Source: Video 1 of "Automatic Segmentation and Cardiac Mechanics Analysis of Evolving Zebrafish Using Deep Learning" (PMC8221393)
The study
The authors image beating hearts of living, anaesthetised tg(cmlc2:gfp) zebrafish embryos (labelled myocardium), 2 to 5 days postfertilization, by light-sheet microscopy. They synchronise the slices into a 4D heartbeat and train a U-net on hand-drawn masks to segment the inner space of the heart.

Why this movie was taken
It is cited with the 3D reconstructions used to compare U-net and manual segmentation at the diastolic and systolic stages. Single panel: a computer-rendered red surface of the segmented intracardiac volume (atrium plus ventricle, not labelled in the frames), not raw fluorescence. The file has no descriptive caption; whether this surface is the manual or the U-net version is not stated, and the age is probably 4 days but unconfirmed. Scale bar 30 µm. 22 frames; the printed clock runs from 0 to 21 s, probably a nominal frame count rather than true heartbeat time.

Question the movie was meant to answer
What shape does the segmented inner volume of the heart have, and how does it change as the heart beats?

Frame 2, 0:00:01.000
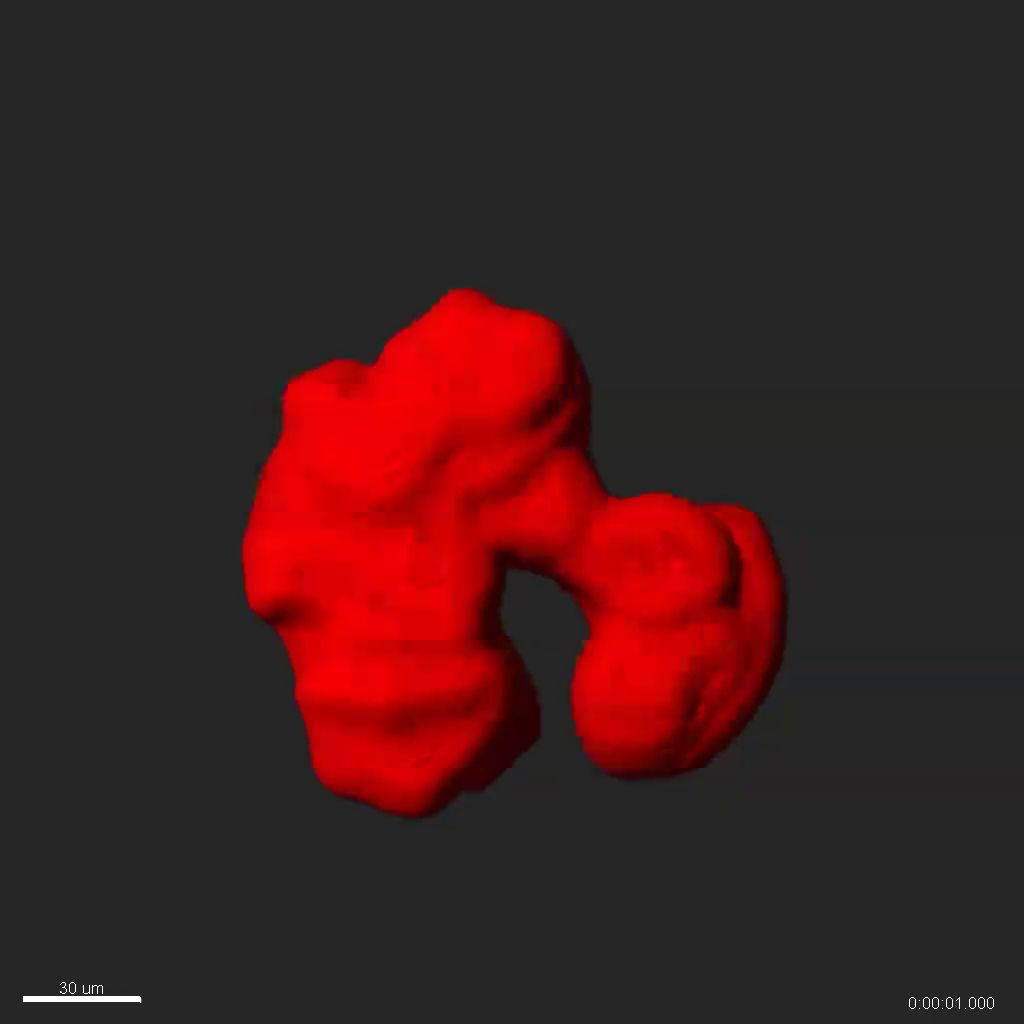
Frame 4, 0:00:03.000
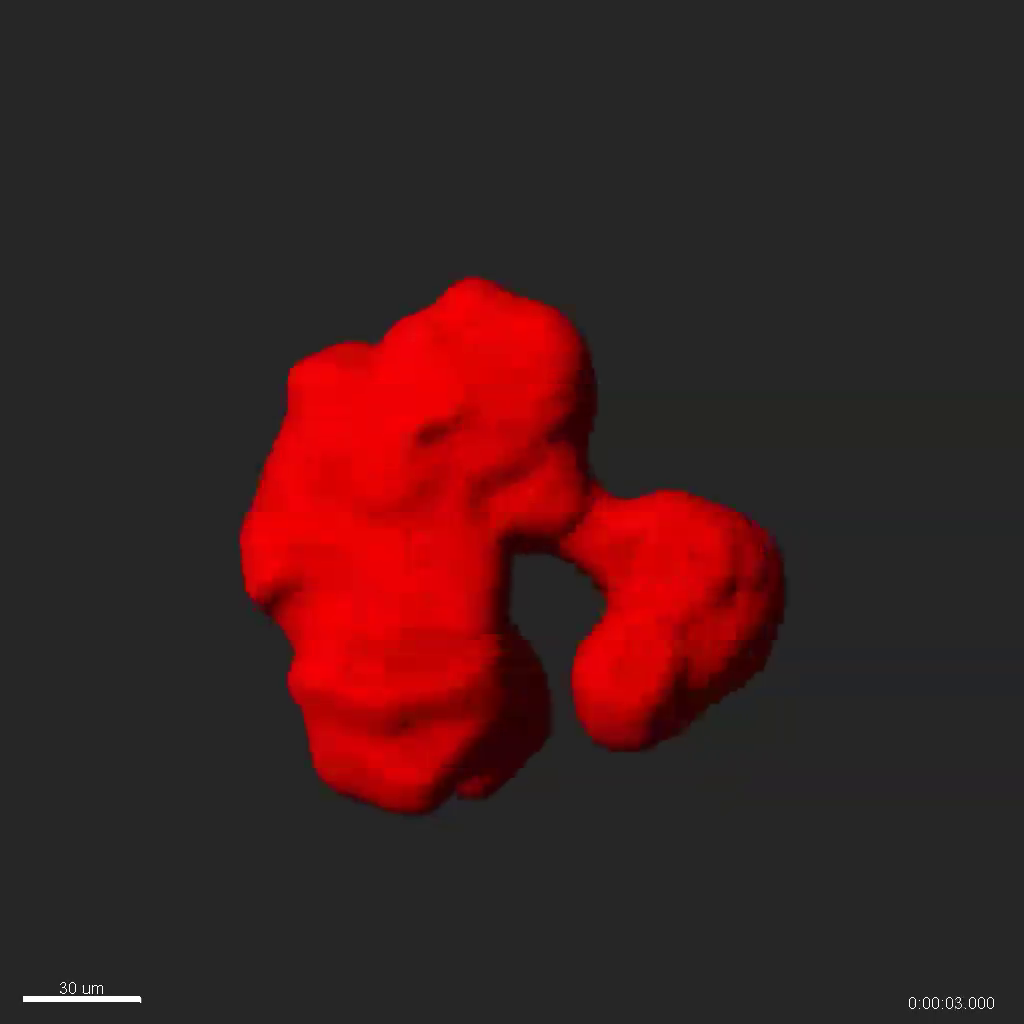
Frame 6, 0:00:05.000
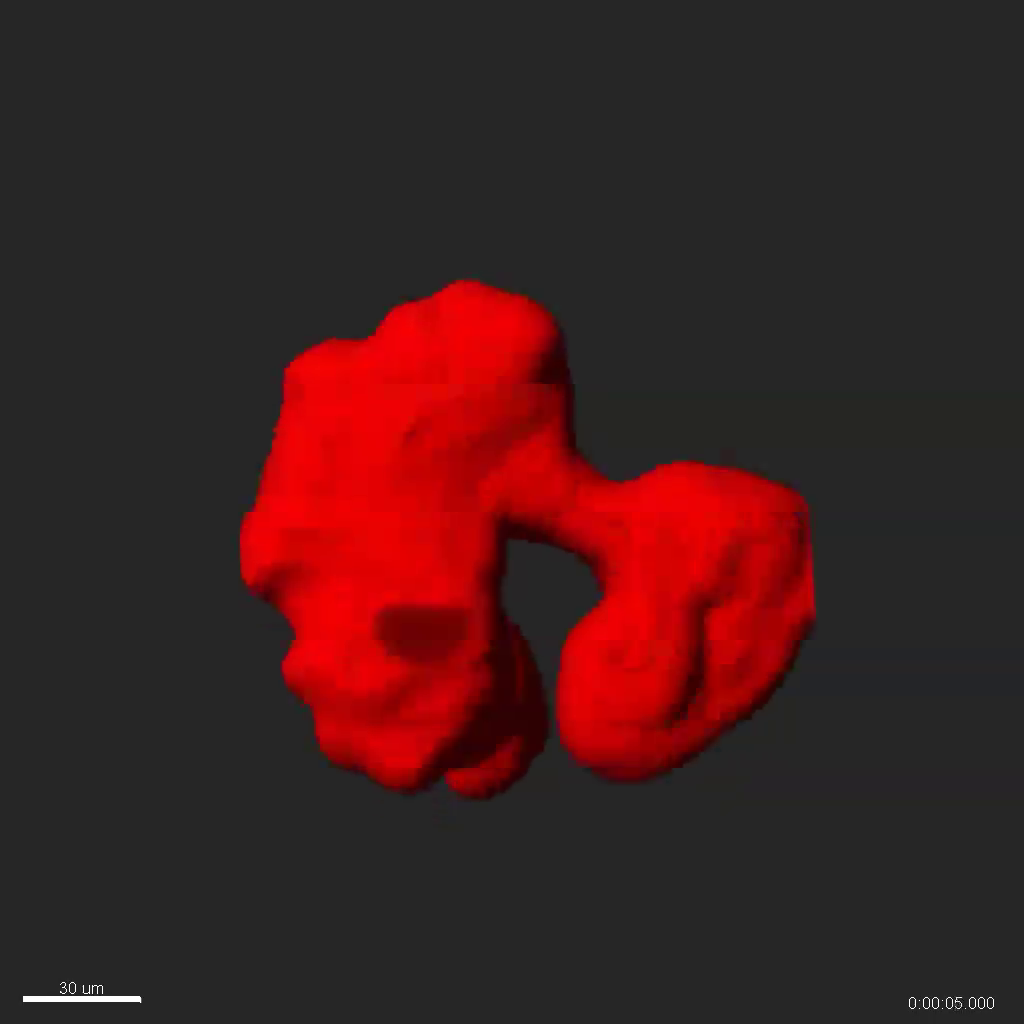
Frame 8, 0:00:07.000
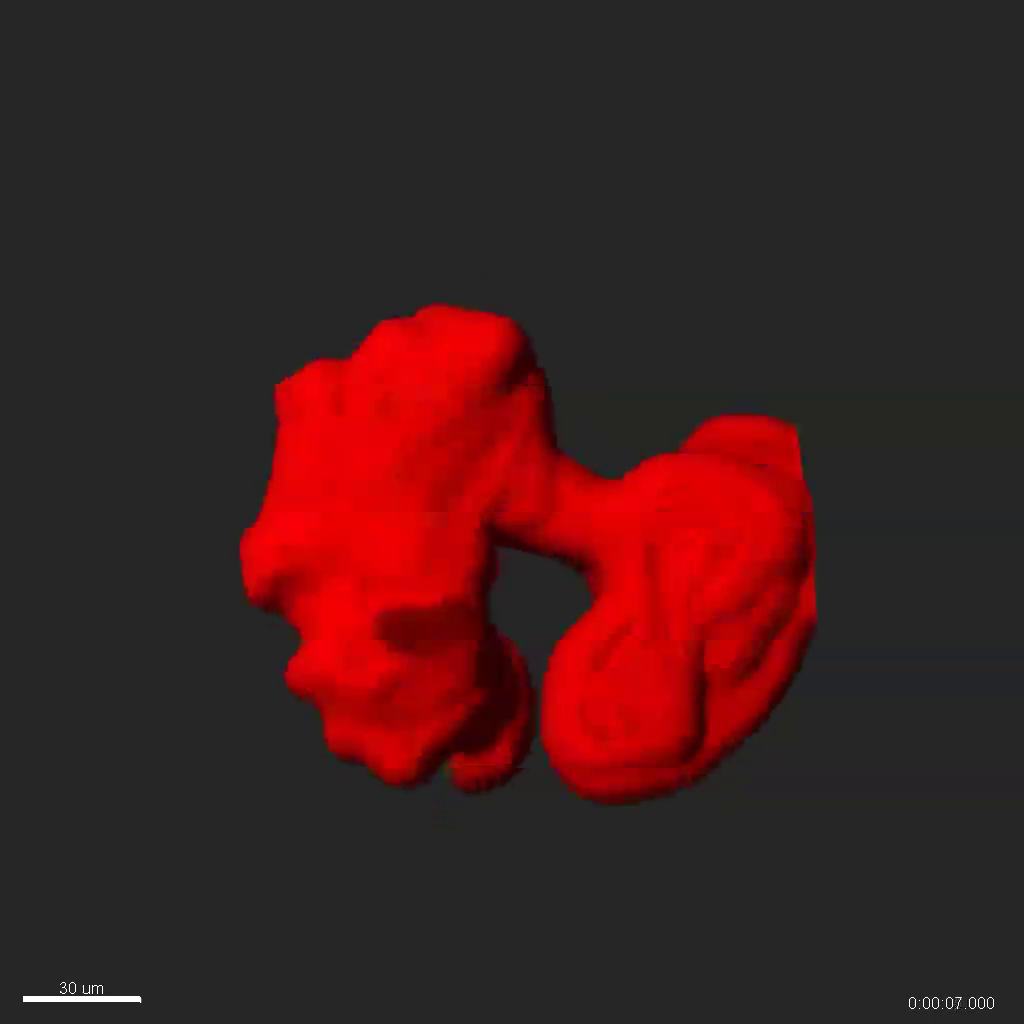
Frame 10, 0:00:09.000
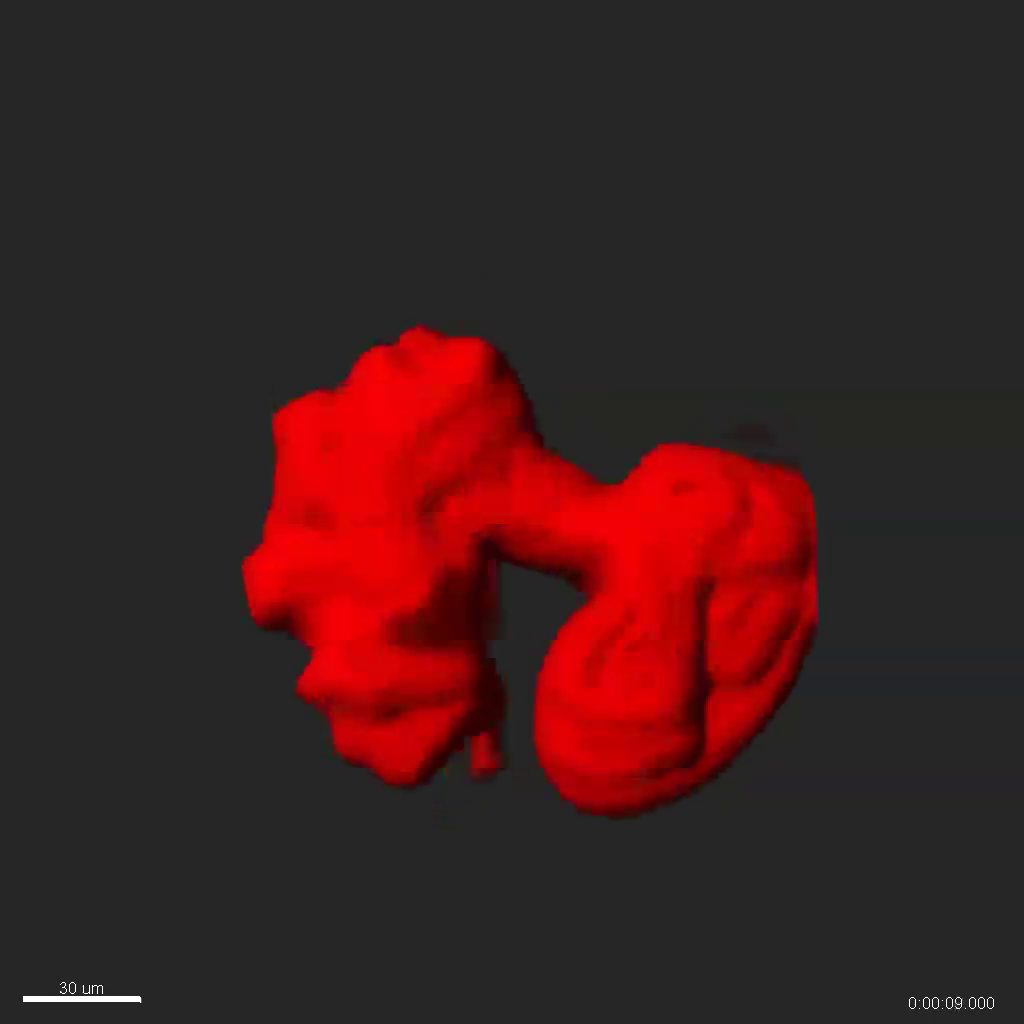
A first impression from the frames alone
Ventricle regains much of its outline before the atrium has emptied much. Seen: between frames 4 and 7 the ventricular outline recovers about half its range while the atrial outline has lost under a third of its own, and the atrial top hardly moves until after frame 6. Frames 20-22 start the same way. Known: in embryonic zebrafish, ventricular filling is usually described as dominated by atrial contraction, with a small early passive component. Inference: ventricular relaxation, perhaps elastic recoil of a compressed trabeculated wall, may draw blood through the canal early. Hidden depth change, clipping of the ventricle late in filling (which exaggerates the early share) and phase errors between slices could each mimic this.

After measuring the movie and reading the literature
Chambers swapped: this is ordinary atrial refilling
By the paper's own labels the chamber that refills early is the atrium, not the ventricle, so in this heart the movie shows an atrium refilling as the ventricle begins to empty, and gives no evidence of early suction into the ventricle.

What cannot be tested comes first: no movie shows blood flow, valves or calcium, and all four movies may show one heart.

A zebrafish heart has one atrium and one ventricle that squeeze in turn. The first reader saw one chamber swell before the other had emptied much, and read it as a ventricle drawing blood from a full atrium. The timing is real. The names are reversed.

Between frames 4 and 7 the right chamber regains 54% of its outline range while the left loses 32%. In Videos 2 and 3, which show the chambers separately, the same phase gives gains of 53-57% against losses of 19-22% in 3 of 3 beats. These movies match the main one at r=0.993 and 0.960, so they are repeats of beats, probably not of fish. Video 4 has a similar order, 1 of 1 beat.

Three of three figures that identify the chambers in images make the left one the ventricle and the right one the atrium. The left is rough, as a trabeculated ventricle should be. The left chamber refills almost entirely while the right shrinks: 97% and 100% of its gain in two complete refills, 95% in the main movie. That fits filling driven by atrial contraction, stated for larvae in PMC8771564.

So frames 4-8 show the atrium relaxing as the ventricle starts to empty. Its blood presumably comes from the veins and need not match the ventricle's loss. This is inference, and one measurement cuts against a shut canal: the neck never closes and widens from 80 to 111 pixels in frames 6-13, so backflow is possible. Video 3 also lacks the flat ventricular minimum seen in the main movie; it drops abruptly before atrial contraction.

I tested the artefacts. Clipping of the right chamber does not make the lead, since Video 2 gives the same gain. Depth loss does bias it: the ventricle's flat cap loses 75-87% of its area while the outline loses about 20%. The paper's volumes, read by eye, still show the atrium about half refilled when the ventricle has lost about 28-35%, in 2 of 2 beats read closely. They may share the depth cut and timing errors.

The source paper plots this in Fig 5B and states rapid atrial relaxation at 4 and 5 days. Only the explicit fractional comparison is unnamed there. Early ventricular suction is not supported; a small venous reservoir phase stays possible but unproven.

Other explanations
1. First reader: R is the ventricle, filling early by elastic recoil. For: timing is real, in outline and in Fig 5B volume. Against: labels in 3 of 3 figures, roughness, neck timing. About 3%.
2. Lead is only an artefact of outline, clipping or depth. For: L's depth cap loses 75-87% of its area while its outline loses about 20%. Against: R gain is the same in Video 2, where clipping is less evident, and the lead persists in Fig 5B, 2 of 2 beats read closely. Fig 5B comes from masks with the same depth cut, so it is not a clean test. About 15%.
3. Slice phase errors or shifting of the chamber divider. For: abrupt steps in Video 3 and total volume not flat. Against: same order in 3 of 3 beats; but a fixed alignment error would also repeat, so repetition does not exclude it. About 15% as main cause of the lead.
4. Backflow from ventricle to atrium. For: neck open and widening in frames 6-13; PMC8284633 reports flow reversal across valves at 3 dpf. Against: no direct evidence here. Not testable; about 15% as a contributor.
(2-4 concern the size or source of the lead and can coexist with the main explanation.)

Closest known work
Nearest: PMC8221393 (source, opened): same curves, apparently the same heart, and rapid atrial relaxation at 4-5 dpf stated. Left as new: only the explicit comparison of fractional gain and loss, which is a reading of its Fig 5B.
PMC8771564 (opened in passages): larvae at 3 and 5 dpf; atrium and ventricle contract and relax alternately; atrial contraction is the main determinant of ventricular filling. Same: the corrected sequence. Differs: calcium and diameters, not volumes.
PMC6826023 (opened in passages): 48-52 hpf light-sheet segmentation; mirror-image chamber areas. Differs: younger, no lead analysed in the passages read.
PMC8284633 (opened in passages): 3-5 dpf blood flow plus myocardium; rapid flow in diastole, flow reversal. Differs: ventricle-centred.
PMC4200839 (human left atrium review; opened but my search words found nothing): not used as evidence.
PMC10283270 (not opened): 4D light-sheet contractility.

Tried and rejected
First automatic neck cut failed in many frames; its revision merged the chambers at frame 7; a marker-based split worked in all 22, with erosion needed in frames 7, 21, 22. Rejected after testing: that clipping of R exaggerates the early share, since Video 2 gives the same value. Narrowed: the flat minimum of L before R contracts, which Video 3 does not show. Area^1.5 kept the lead (frame 7: .50 vs .34) but is unsafe on cut surfaces. Lag search between Videos 2 and 3 peaked at zero (r=.914), so no overall phase shift. Fig 5B read by eye from enlarged crops, not digitised. Searches for zebrafish atrial reservoir filling returned mostly human work.

